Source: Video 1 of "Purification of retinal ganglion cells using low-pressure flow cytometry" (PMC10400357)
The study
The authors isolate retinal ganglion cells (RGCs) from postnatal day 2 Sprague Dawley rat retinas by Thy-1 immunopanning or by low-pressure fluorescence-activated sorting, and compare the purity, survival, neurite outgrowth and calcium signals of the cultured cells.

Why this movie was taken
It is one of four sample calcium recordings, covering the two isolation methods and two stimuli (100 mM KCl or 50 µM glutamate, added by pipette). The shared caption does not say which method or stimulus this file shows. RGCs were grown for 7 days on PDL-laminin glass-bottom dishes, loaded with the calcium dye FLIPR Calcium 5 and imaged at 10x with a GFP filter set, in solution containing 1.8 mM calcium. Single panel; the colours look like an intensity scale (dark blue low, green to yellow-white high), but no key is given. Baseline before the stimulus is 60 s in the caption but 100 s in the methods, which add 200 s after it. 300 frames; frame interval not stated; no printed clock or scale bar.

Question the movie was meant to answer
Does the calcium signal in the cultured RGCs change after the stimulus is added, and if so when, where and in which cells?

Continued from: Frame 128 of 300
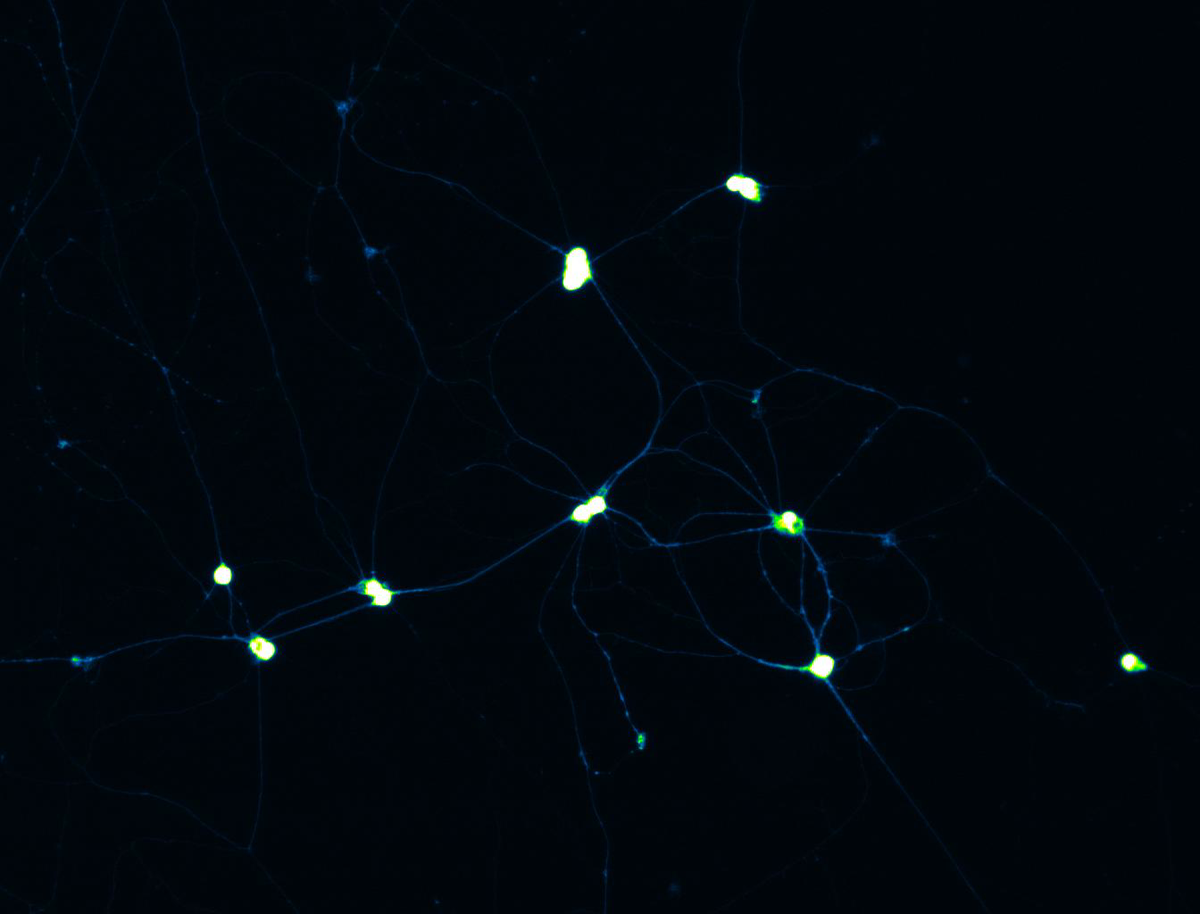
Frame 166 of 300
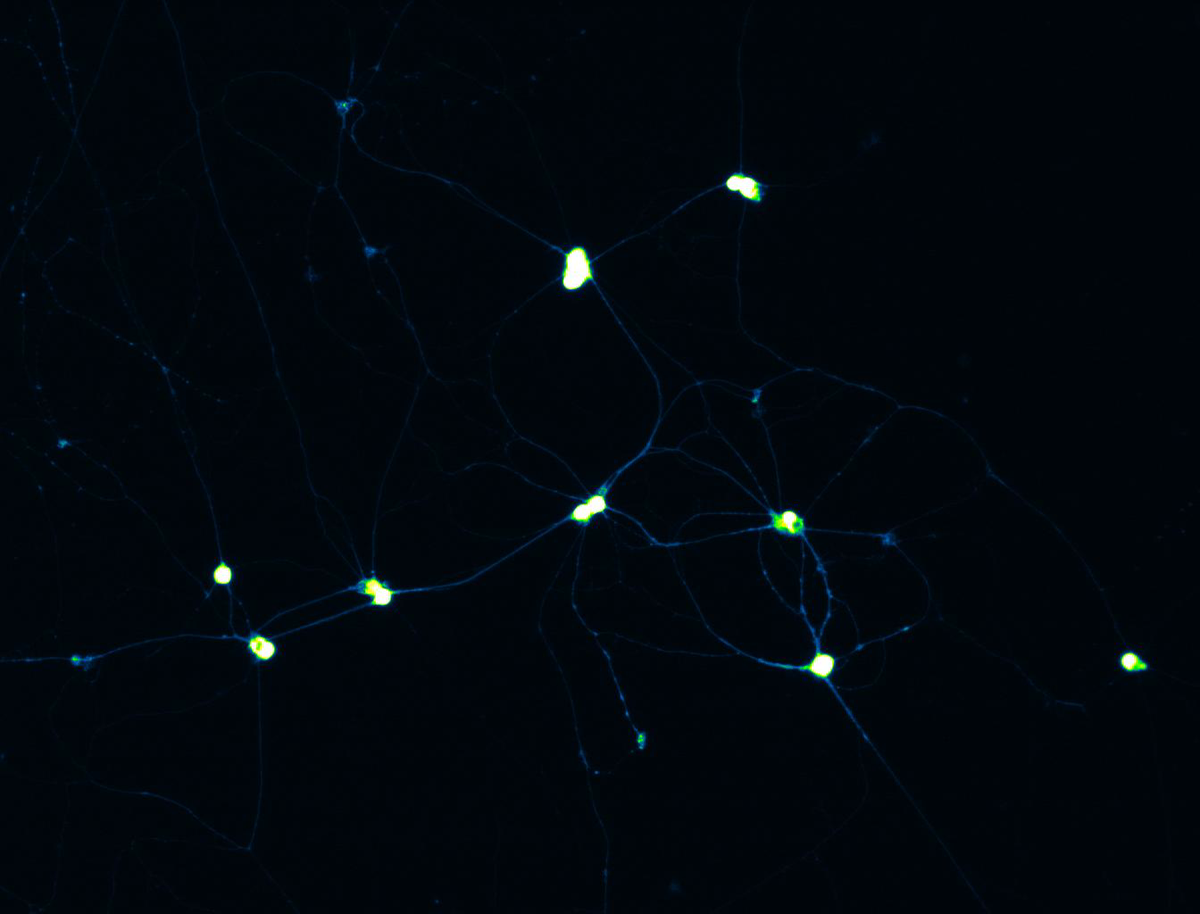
The retinal ganglion cells are still holding raised calcium, now more than 50 frames after the response began, but they are starting to relax. No soma has returned to baseline or started to oscillate. The saturated area of most responding somata shrinks slightly, and those below the ceiling fade more clearly: both somata in the clump left of the central pair lose several percent, and the small body below the central pair gives back about a third or more of its gain.

Partial inactivation of calcium channels, or of glutamate receptors if glutamate was used, could let pumps and exchangers gain ground. Photobleaching probably adds to this, since even quiet somata lost about 5 percent per 100 frames before the stimulus, but it is too slow to explain the fastest fading. The isolated soma at the far edge is the exception and stays near its peak, in keeping with its late start.

A small body at a branch point in the far upper network goes the other way, brightening between about frames 147 and 158 and staying raised. Local calcium build-up is possible, although finer detail appears in it too, so refocusing may contribute. Somata and main neurites keep their dye and outlines, with no obvious swelling.

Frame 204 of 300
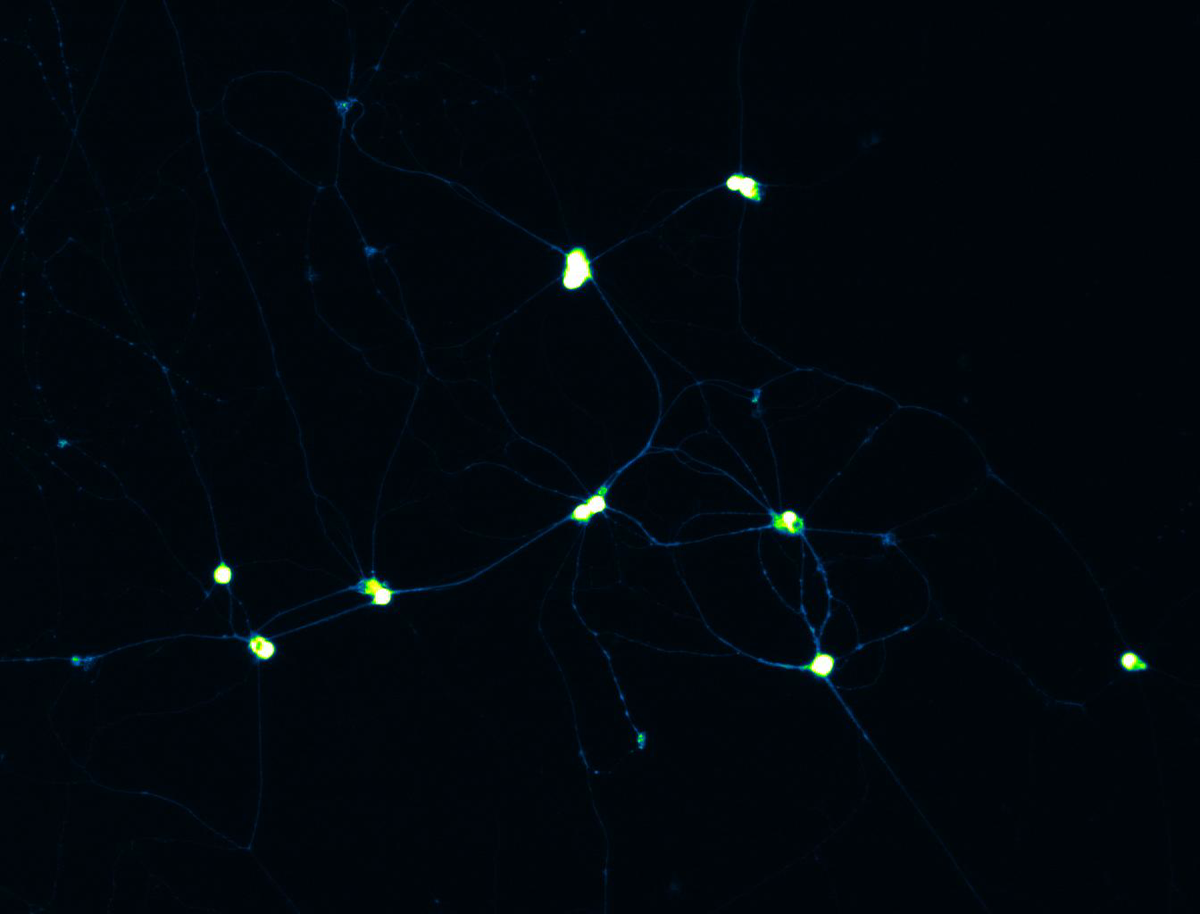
The retinal ganglion cells still hold high calcium about 90 frames after the response began, but the slow relaxation has progressed. The dimmer soma in the clump left of the central pair fades the most, losing more than a tenth of its Calcium 5 signal before levelling off near frame 195, while its brighter partner and the dimmer part of the right-hand clump slip more gently. Several somata that had been saturated now sit just under the ceiling. Entry is probably being trimmed by channel or receptor inactivation while pumps and exchangers keep working. Bleaching likely explains part of the shared slow fade, but not the faster drop in one member of a touching pair.

One small site moves the other way. A spot at the base of the thick neurite bundle, touching the upper soma of the central pair, gains signal from about frame 166 to 190 and then stays raised, while nearby neurites change little. Local calcium build-up in a proximal neurite or small attached process is plausible, perhaps where clearance is failing. A bleb that collects dye would look similar; in other neurons, focal swellings are a hallmark of glutamate toxicity (PMC11816953), but one spot is not yet evidence of injury.

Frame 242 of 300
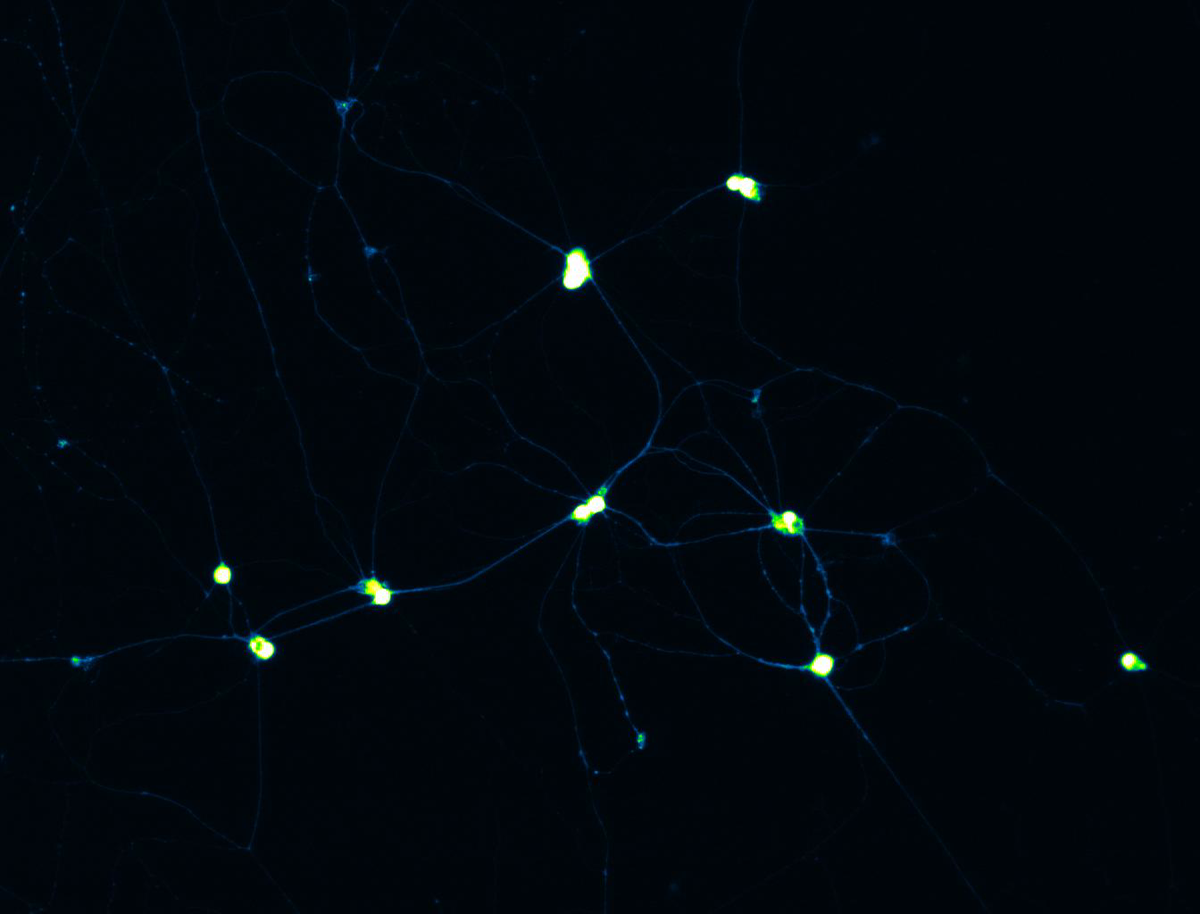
One retinal ganglion cell loads with calcium a second time while most of the network stays on its slowly sagging plateau, about 130 frames after the response began. The dimmer part of the right-hand clump had been fading, then gains about a fifth in Calcium 5 signal between roughly frames 215 and 242, back to its first peak. Its clump neither shifts nor changes focus as it does so. Renewed firing, further channel opening or failing clearance could each do this; cell swelling or rounding would look similar.

Other compartments join in. The dimmer soma in the clump left of the central pair partly recovers its lost signal, and a varicosity on a long neurite far from the somata roughly doubles from about frame 205 onward. In other neurons, prolonged glutamate drive can lead to delayed calcium deregulation, a late secondary rise (PMC9313431). These scattered rises would fit an early, local form of it, but neither the stimulus nor any injury is shown here.

The spot at the base of the thick neurite bundle stays raised without spreading. No responding soma returns to rest. Somata keep their dye and main neurites stay continuous, so membranes have not visibly ruptured.

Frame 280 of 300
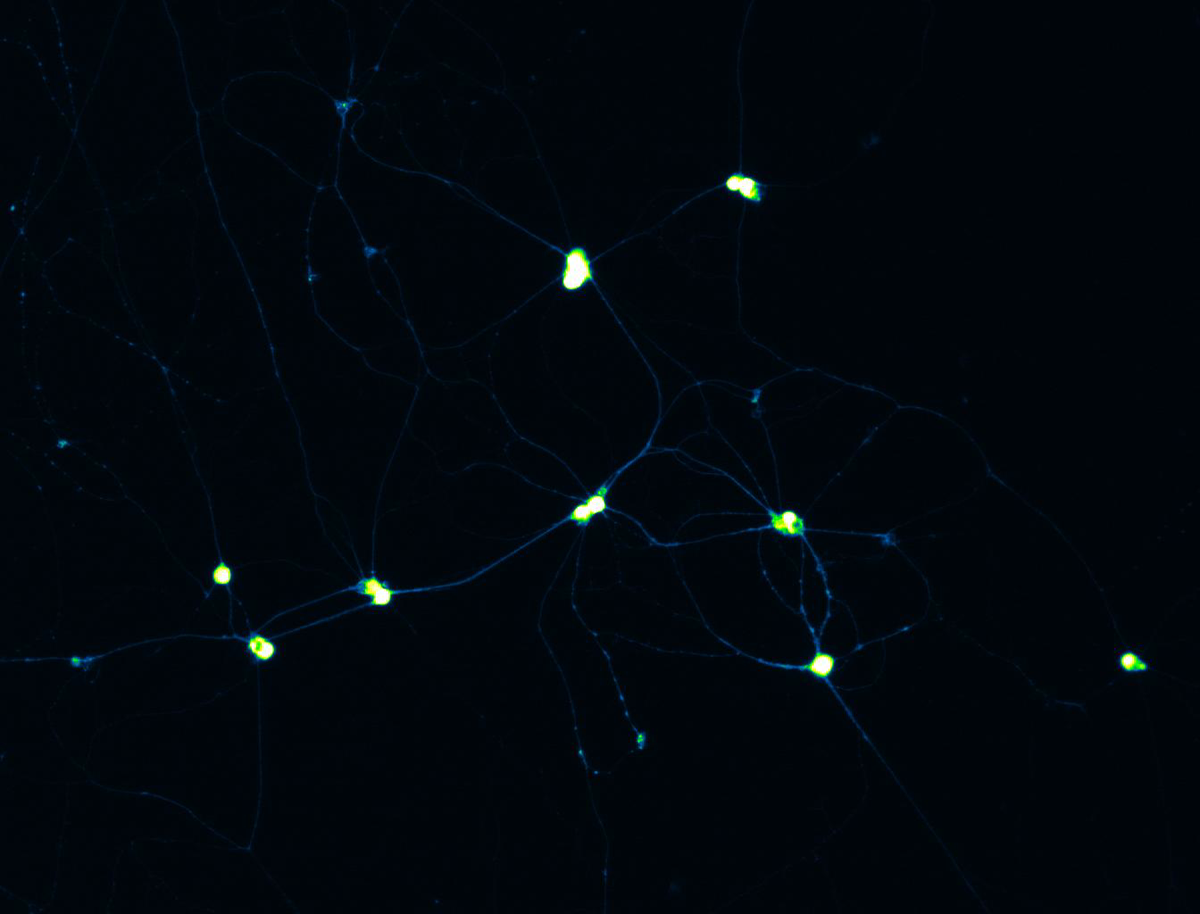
The retinal ganglion cells remain at raised calcium about 170 frames after the response began, and no responding soma has returned to rest. The once spontaneously active solitary soma sits just under the top of the scale. The dimmer part of the right-hand clump keeps its second rise, and the dimmer soma of the clump left of the central pair stays partly recovered. Most other somata go on fading very slowly, at a pace that bleaching alone could explain, so entry and removal are close to balance.

The main new change is in a neurite. A single bead on a long process below the central pair gains Calcium 5 signal from about frame 250, is still brightening slowly at frame 280, and has nearly doubled by then, while the neurite on either side changes little. The distant varicosity that rose earlier has levelled off and stays raised. Calcium may be building up in varicosities whose clearance is lagging, but slight swelling would also collect dye there, and a small focus shift could contribute. No wave spreads from either site and the processes stay continuous, so this is not evidence of general neurite breakdown. The somata likewise keep their dye.

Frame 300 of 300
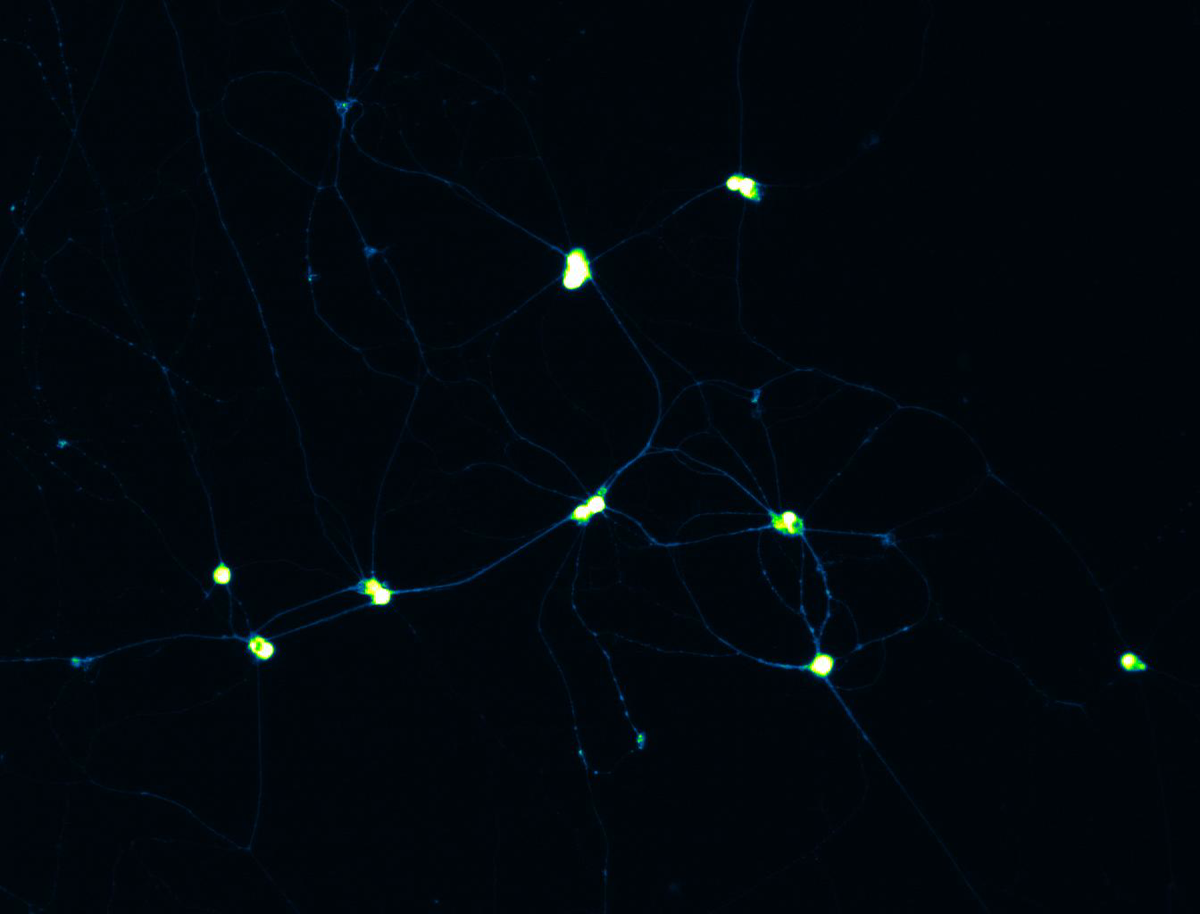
The retinal ganglion cells end the recording with little further change, still at raised calcium about 190 frames after the response began. No responding soma recovers. The bead below the central pair and the dimmer part of the right-hand clump keep their late rises without spreading, which fits locally stable compartments rather than advancing damage.

Over the whole movie, calcium did change: after sparse spontaneous activity in the solitary soma and, more weakly, in several clumps, it rose in nearly every soma that could be judged within about seven frames, starting near frame 110. Most somata then gave back roughly a fifth to a third of their displayed rise by the end, partly through bleaching, while some neurites fell much faster. These neurons therefore kept working calcium-entry pathways, and some clearance, after isolation and a week in culture. The persistence suggests continuing depolarisation or receptor drive, but it fits either KCl or glutamate. Without washout or a longer recording, reversible loading cannot be told from early overload, and saturation prevents comparing peak sizes.

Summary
Retinal ganglion cells keep resting cytosolic calcium low with pumps and exchangers, against 1.8 mM outside. After a week in culture, these cells formed a sparse network of single and clumped somata joined by neurites. During the first 104 frames most held a steady Calcium 5 signal, but one solitary soma rose repeatedly (near frames 6 to 12, 52 to 57 and 105), and several clumps showed smaller steps of about a tenth. Drifting material from frame 104 suggests stimulus addition, which fits the 100 s baseline if frames were one second apart. Focus dipped over the next few frames.

From frame 110, separate clumps loaded with calcium almost together, the lowest left-hand clump first, and the late cells followed by frame 117. The likely route is voltage-gated channels, joined by glutamate receptors if glutamate was used. Somata then stayed high to frame 300 while relaxing slowly, partly through bleaching. The late soma's long process lost more than a third of its rise within about twelve frames. A few small sites and one soma rose again late. Somata kept their dye and main neurites stayed continuous.

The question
Yes: calcium signal rose after the probable addition, and the movie answers when, where and in which cells fairly well. The rise is clear between frames 110 and 117, strongest in somata and also seen in attached neurites. Nearly every soma that can be judged responded, including the dimmer part of the right-hand clump; the small body below the central pair gained about a third. All stayed above baseline through frame 300, with roughly a fifth to a third of the displayed rise lost in most somata. Two sister recordings also rise near frames 106 to 109 and decline slowly, which supports a timed addition. Addition is still inferred from flow, without a marker, vehicle control or printed clock. Saturation hides peak size and changes in already bright cells. The movie cannot identify the stimulus or isolation method.

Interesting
1. Spontaneous activity preceded the response. The solitary cell fired repeatedly, its neighbouring clump twice crested close to it, and the two left-hand clumps stepped up together near frame 84. This could mean intrinsic excitability with weak coupling. I am confident of the solitary cell's activity, less so of coupling, since a few coincidences could be chance. Longer baselines, tetrodotoxin and synaptic blockers would test this.

2. Cells differed in onset by about three frames, and the late ones lay on the same side of the network. Delivery is probably uneven, though thresholds, receptors or channels may also vary, since touching somata differed too. The lag is clear; its cause is less certain. Fast uniform perfusion with a tracer dye, then subtype staining of the same cells, would separate these.

3. Scattered sites rose late, long after the main response: the base of the thick neurite bundle (about frames 166 to 190), a distant varicosity (from about 205), the dimmer part of the right-hand clump (about 215 to 242) and a bead below the central pair (from about 250). They could be compartments with failing calcium clearance, or swellings collecting dye. The rises are clear; my confidence in the cause is low. Ratiometric imaging with a volume marker and mitochondrial dye, followed by washout and survival tracking, would test both.

